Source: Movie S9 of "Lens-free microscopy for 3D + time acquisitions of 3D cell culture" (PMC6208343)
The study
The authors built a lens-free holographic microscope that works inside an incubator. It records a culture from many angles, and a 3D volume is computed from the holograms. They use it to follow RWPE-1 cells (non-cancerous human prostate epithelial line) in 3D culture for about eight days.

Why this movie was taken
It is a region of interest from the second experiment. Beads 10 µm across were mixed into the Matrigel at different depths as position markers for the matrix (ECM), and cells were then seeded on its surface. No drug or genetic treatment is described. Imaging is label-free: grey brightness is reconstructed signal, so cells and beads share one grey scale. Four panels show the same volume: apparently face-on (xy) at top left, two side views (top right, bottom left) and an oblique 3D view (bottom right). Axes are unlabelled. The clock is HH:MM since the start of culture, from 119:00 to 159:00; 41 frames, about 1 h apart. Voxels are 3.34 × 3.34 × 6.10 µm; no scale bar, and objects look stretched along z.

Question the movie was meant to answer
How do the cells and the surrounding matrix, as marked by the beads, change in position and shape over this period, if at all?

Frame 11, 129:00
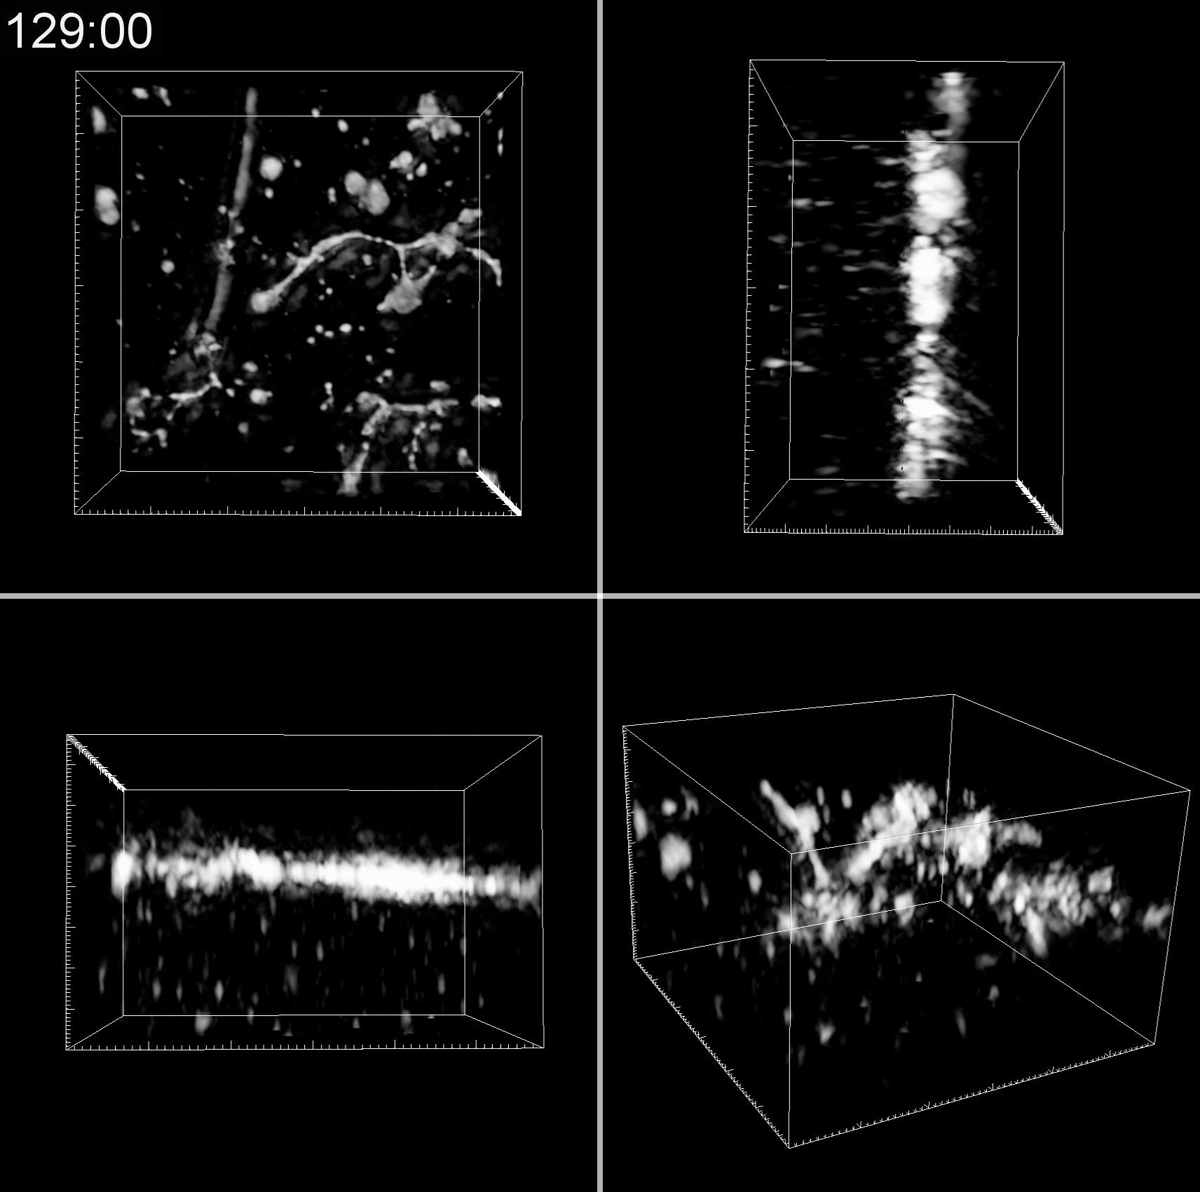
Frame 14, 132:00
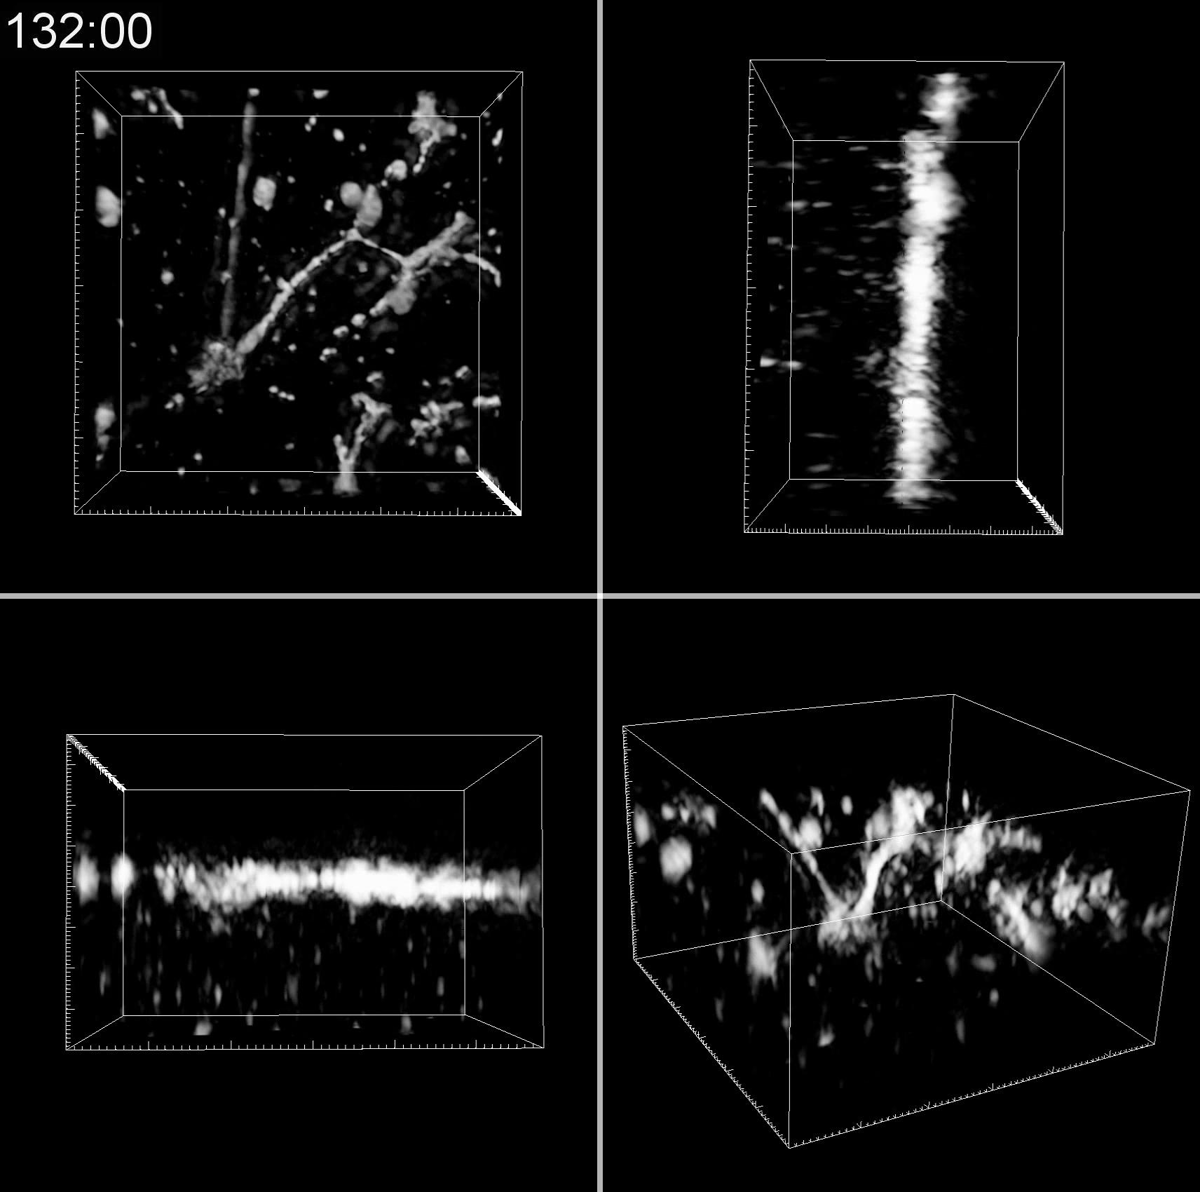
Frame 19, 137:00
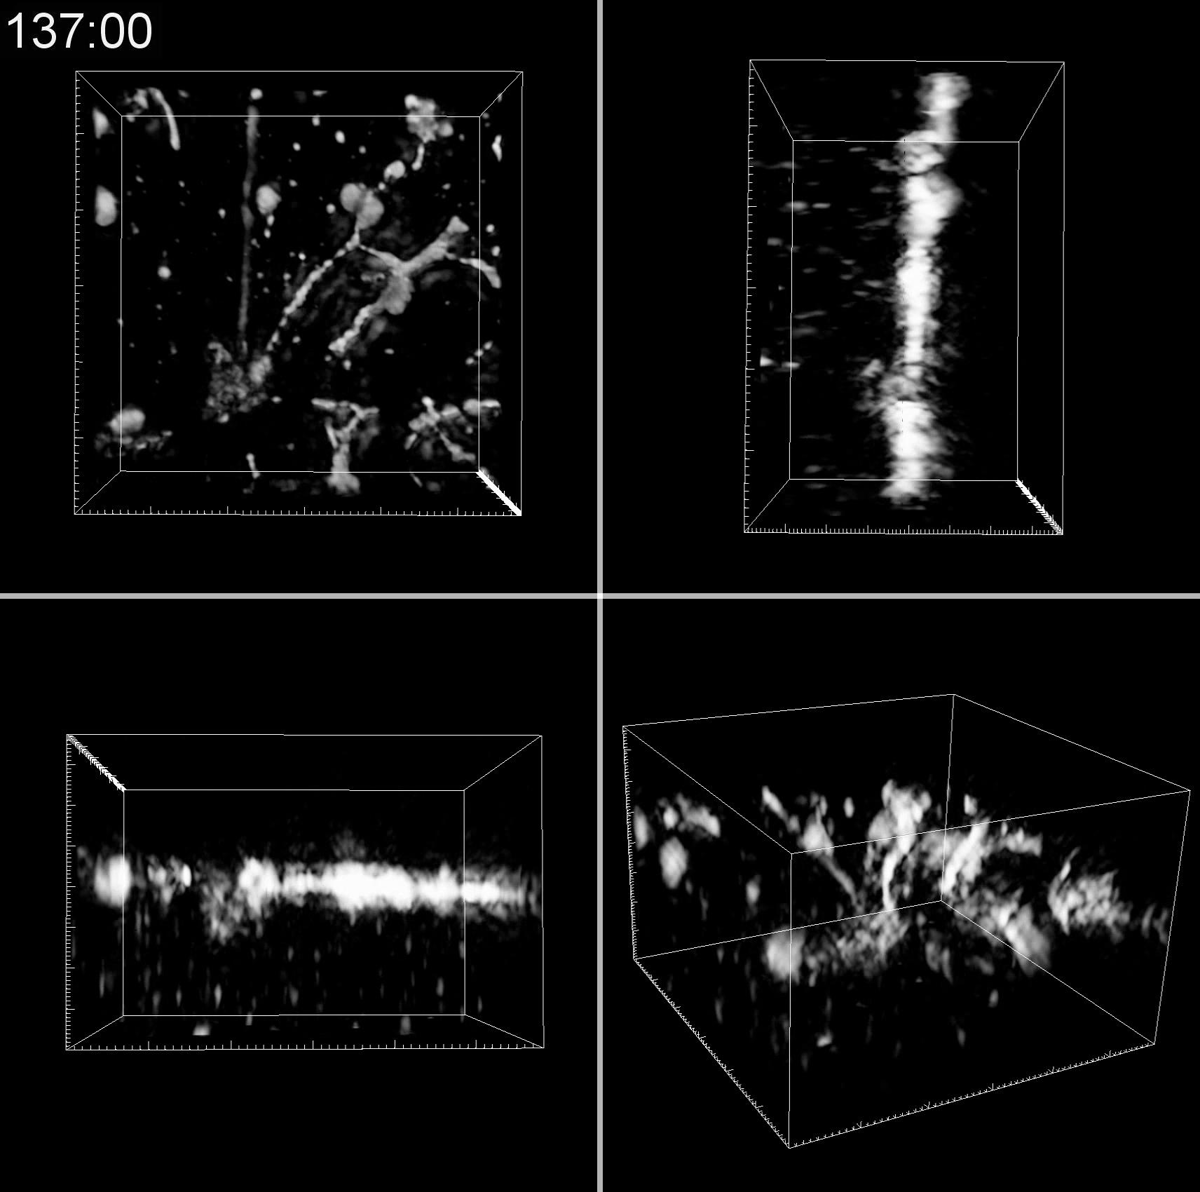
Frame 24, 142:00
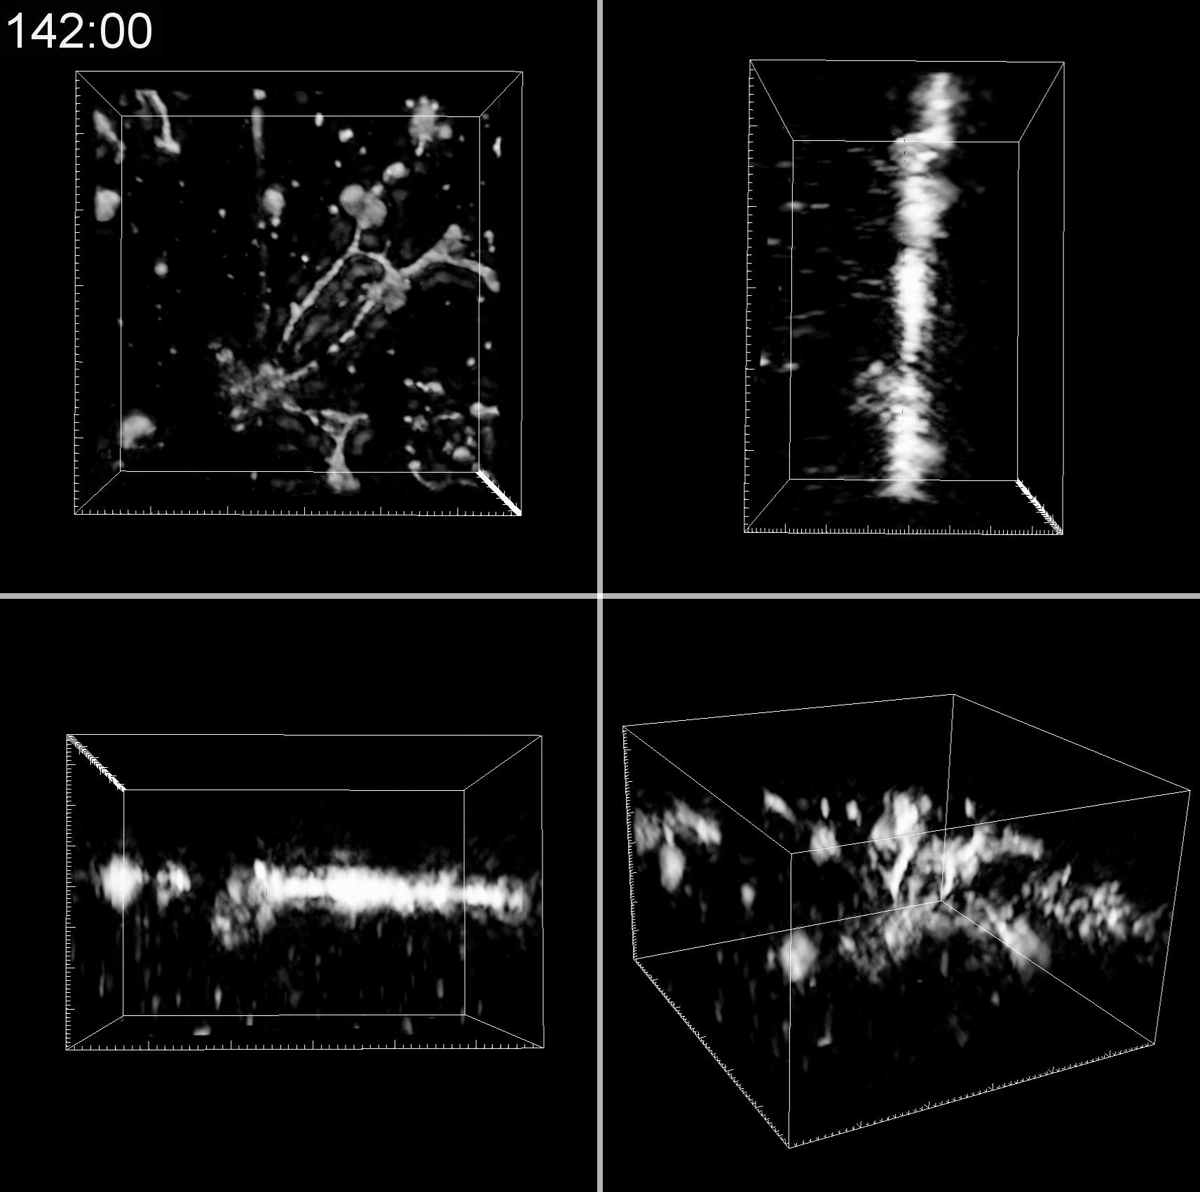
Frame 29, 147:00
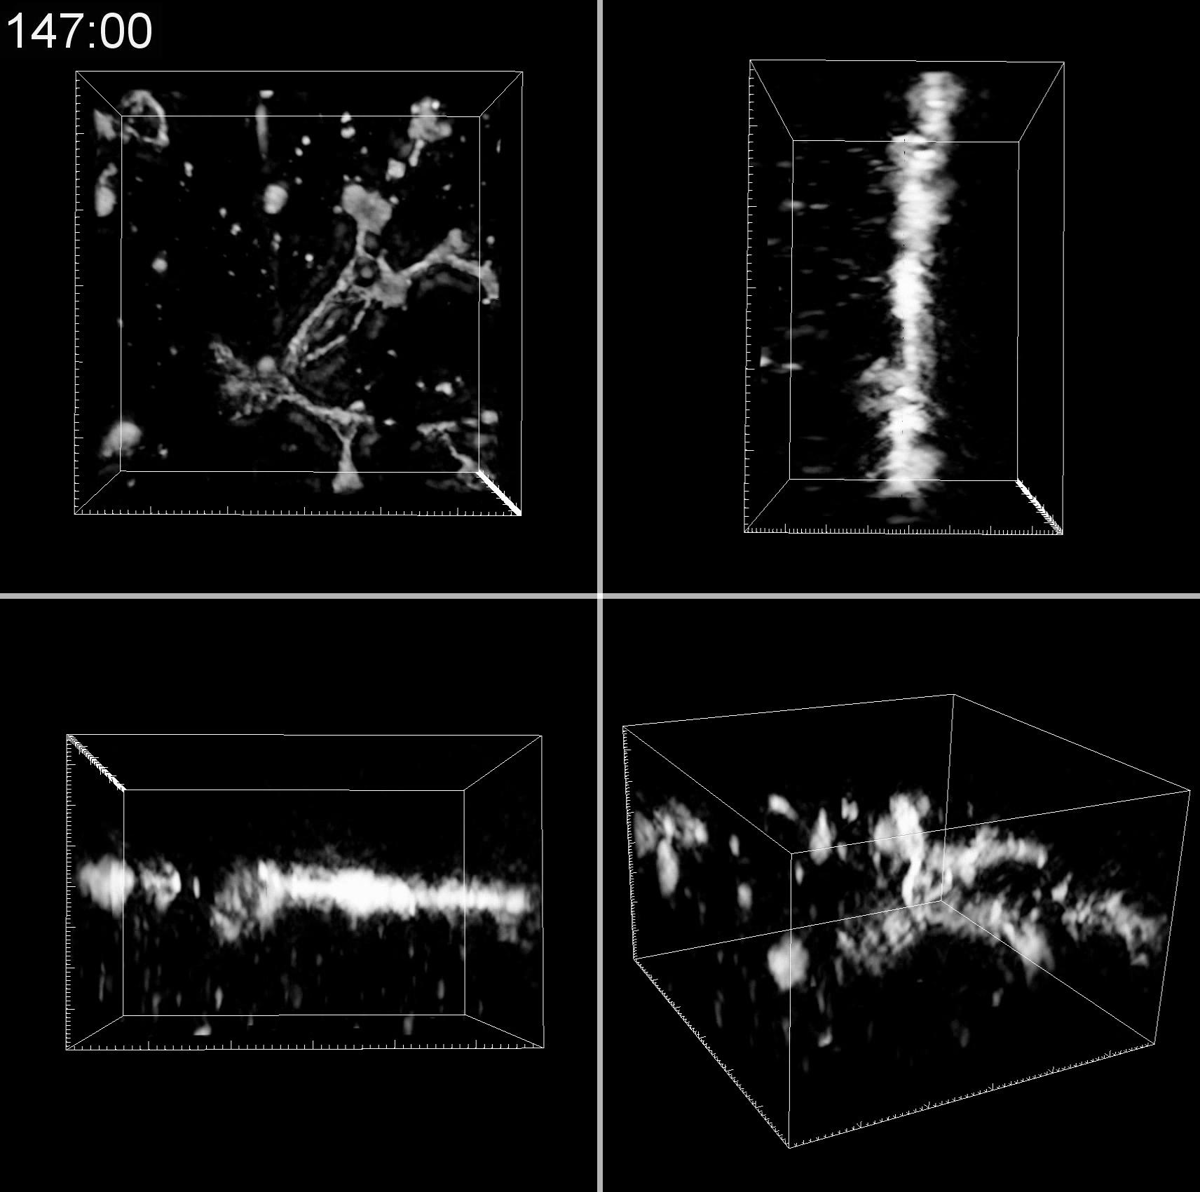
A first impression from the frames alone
Matrix keeps its deformation after a cord parts. The cord shows a gap at 135:00 (parting noted at 134:00), yet the inward-shifted body and most specks do not spring back through 142:00. An elastic gel relieved of its load should recoil. Inference: the gel flowed or was remodelled plastically, which would give the culture a mechanical memory of an earlier link. Load held by links below detection or by other arms is the main alternative.

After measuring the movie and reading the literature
Gel stays pulled in after a string breaks
When a string of prostate cells breaks for a few hours, none of the pulled-in gel springs back at once, but about half of the gel's shift came before the string reached the pulling clump and the clump is still there, so this does not show that the gel remembers.

The decisive test, unloading the cells, is absent and cannot be run on this movie. What follows is one cord and one event.

A clump of prostate epithelial cells draws in the Matrigel around it. A curved cord of cells reaches the clump, parts near its upper anchor, and the first reader took the lack of spring-back as gel memory.

The parting is real but short: whole at 133 h, a clear gap at 134-135 h, joined again by 137 h, with smaller gaps later.

The lack of sudden recoil is real too. Across the gap 23 of 37 specks move further inward, 6 stay and 8 move outward. At 142 h 26 of 37 keep at least nine tenths of their shift. But the first reader missed a split: 8 of 14 specks near the hub have slipped back by over a tenth (median kept 0.83), while 20 of 23 distant ones hold or creep further in. In S6, the same event in a plain projection, the shift also holds for six hours.

The inference does not follow, because it needs the cord to have held the gel. Movement began two to four hours before the cord touched the hub: 32 of 35 inward-moving specks had made at least 30% of their shift by 130 h, median 47%. The paper places the source of traction at the hub. The hub's signal persists and it gains another arm by about 140 h. If it still pulls, an elastic gel would also stay drawn in. Whether it pulls was not measured.

Several results go against this simple reading. About half of the shift came after the cord arrived or was close, so the cord may have added load. The hub's bright mass moves about 47 px to the right, so it is not a fixed anchor. Some near specks moved outward at the gap, as a weak elastic release would give, though drift is of similar size.

Movie S5 from the first experiment shows that recoil can be detected: of 8 clearly pulled cell markers, 5 went back by over 70% and 3 did not, so even there the record is mixed. The authors describe the clusters as moving back.

Some slow flow of the gel is likely from published work: Matrigel stress relaxes to zero, and creep over hours is proposed for cell-loaded Matrigel. In collagen, cuts and cytochalasin separated stored from lasting strain.

Seen: a brief gap, no snap-back, partial slow return near the hub. Untested: cause, force, depth and memory. An ordinary case of a known kind.

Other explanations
1. Plastic flow or viscous relaxation of the gel. Sole cause about 12%; contributor about 50%. For: Matrigel stress reported to relax slowly to zero; plastic creep over hours proposed; 3 of 8 S5 markers did not go back. Against: load not shown to be off; 5 of 8 S5 markers went back by over 70%; Matrigel's cyclic plastic loss is only about 5%. S5 markers are cells in another gel, so this is weak either way.

2. The cord carries little load, or a link below detection remains (about 40% as contributor). For: beaded cord, gaps come and go. Against: the gap reaches grey level 0.

3. A small elastic response (about 20%). For: 5 of 14 near specks move outward across the gap, with left-hand ones falling from frame 16. Against: frame-wide drift of 0.4-1 px is of similar size.

4. The hub moves right and specks follow (about 25% for the late near return). For: 47 px centroid shift. Against: the specks beside the cord also go up, away from the hub.

5. Drift or rendering (under 10% for the inward step; about 30% for the late return). Against: 11 control specks show only 0.4-0.7 px drift by frame 17, and 8 of 14 near specks slip back with or without correction.

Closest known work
Nearest opened: PMC6834294 (keyword passages): cell-Matrigel layers proposed as elastic over minutes and plastic over hours under contraction. Same type of gel and timescale; differs in dense layers and torn holes, no cord. Left as new here: only a descriptive record of bead shift kept through one transient cord gap. 
PMC6208343 (source, opened): same event; recoil described for experiment 1 only. 
PMC7612859 (opened, passages): Matrigel mostly linear, about 5% cyclic plastic loss, slow relaxation to zero stress; no cells. 
PMC8115695 (opened, passages): organoid branches in collagen; laser cuts and cytochalasin D give instant relaxation while fibre alignment is kept. This is the proper test, in another matrix. 
Abstracts only: PMC5635002, PMC6472805 (irreversible remodelling of collagen or fibrin), PMC6414652 (recoil on adhesion failure).

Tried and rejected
S6 to 205 h for final residual strain: too few beads survive (n=0-4 per ring within 320 px after frame 160). Automatic cord path: detours at frames 10 and 25 and counts small beading as gaps, so crops decide. Far-field retention after frame 30 (1.3-1.8): rejected, drift is poorly constrained. Automatic cord tip after frame 13 merges with the hub, so contact time is read by eye. S5 first pass had mis-links; its individual values are dropped in favour of the strict filter (14 smooth tracks, 8 pulled over 3 px). My earlier statement that the hub stays in place is withdrawn: its bright centroid moves right. Bead depth not matched. Three searches gave no closer case.

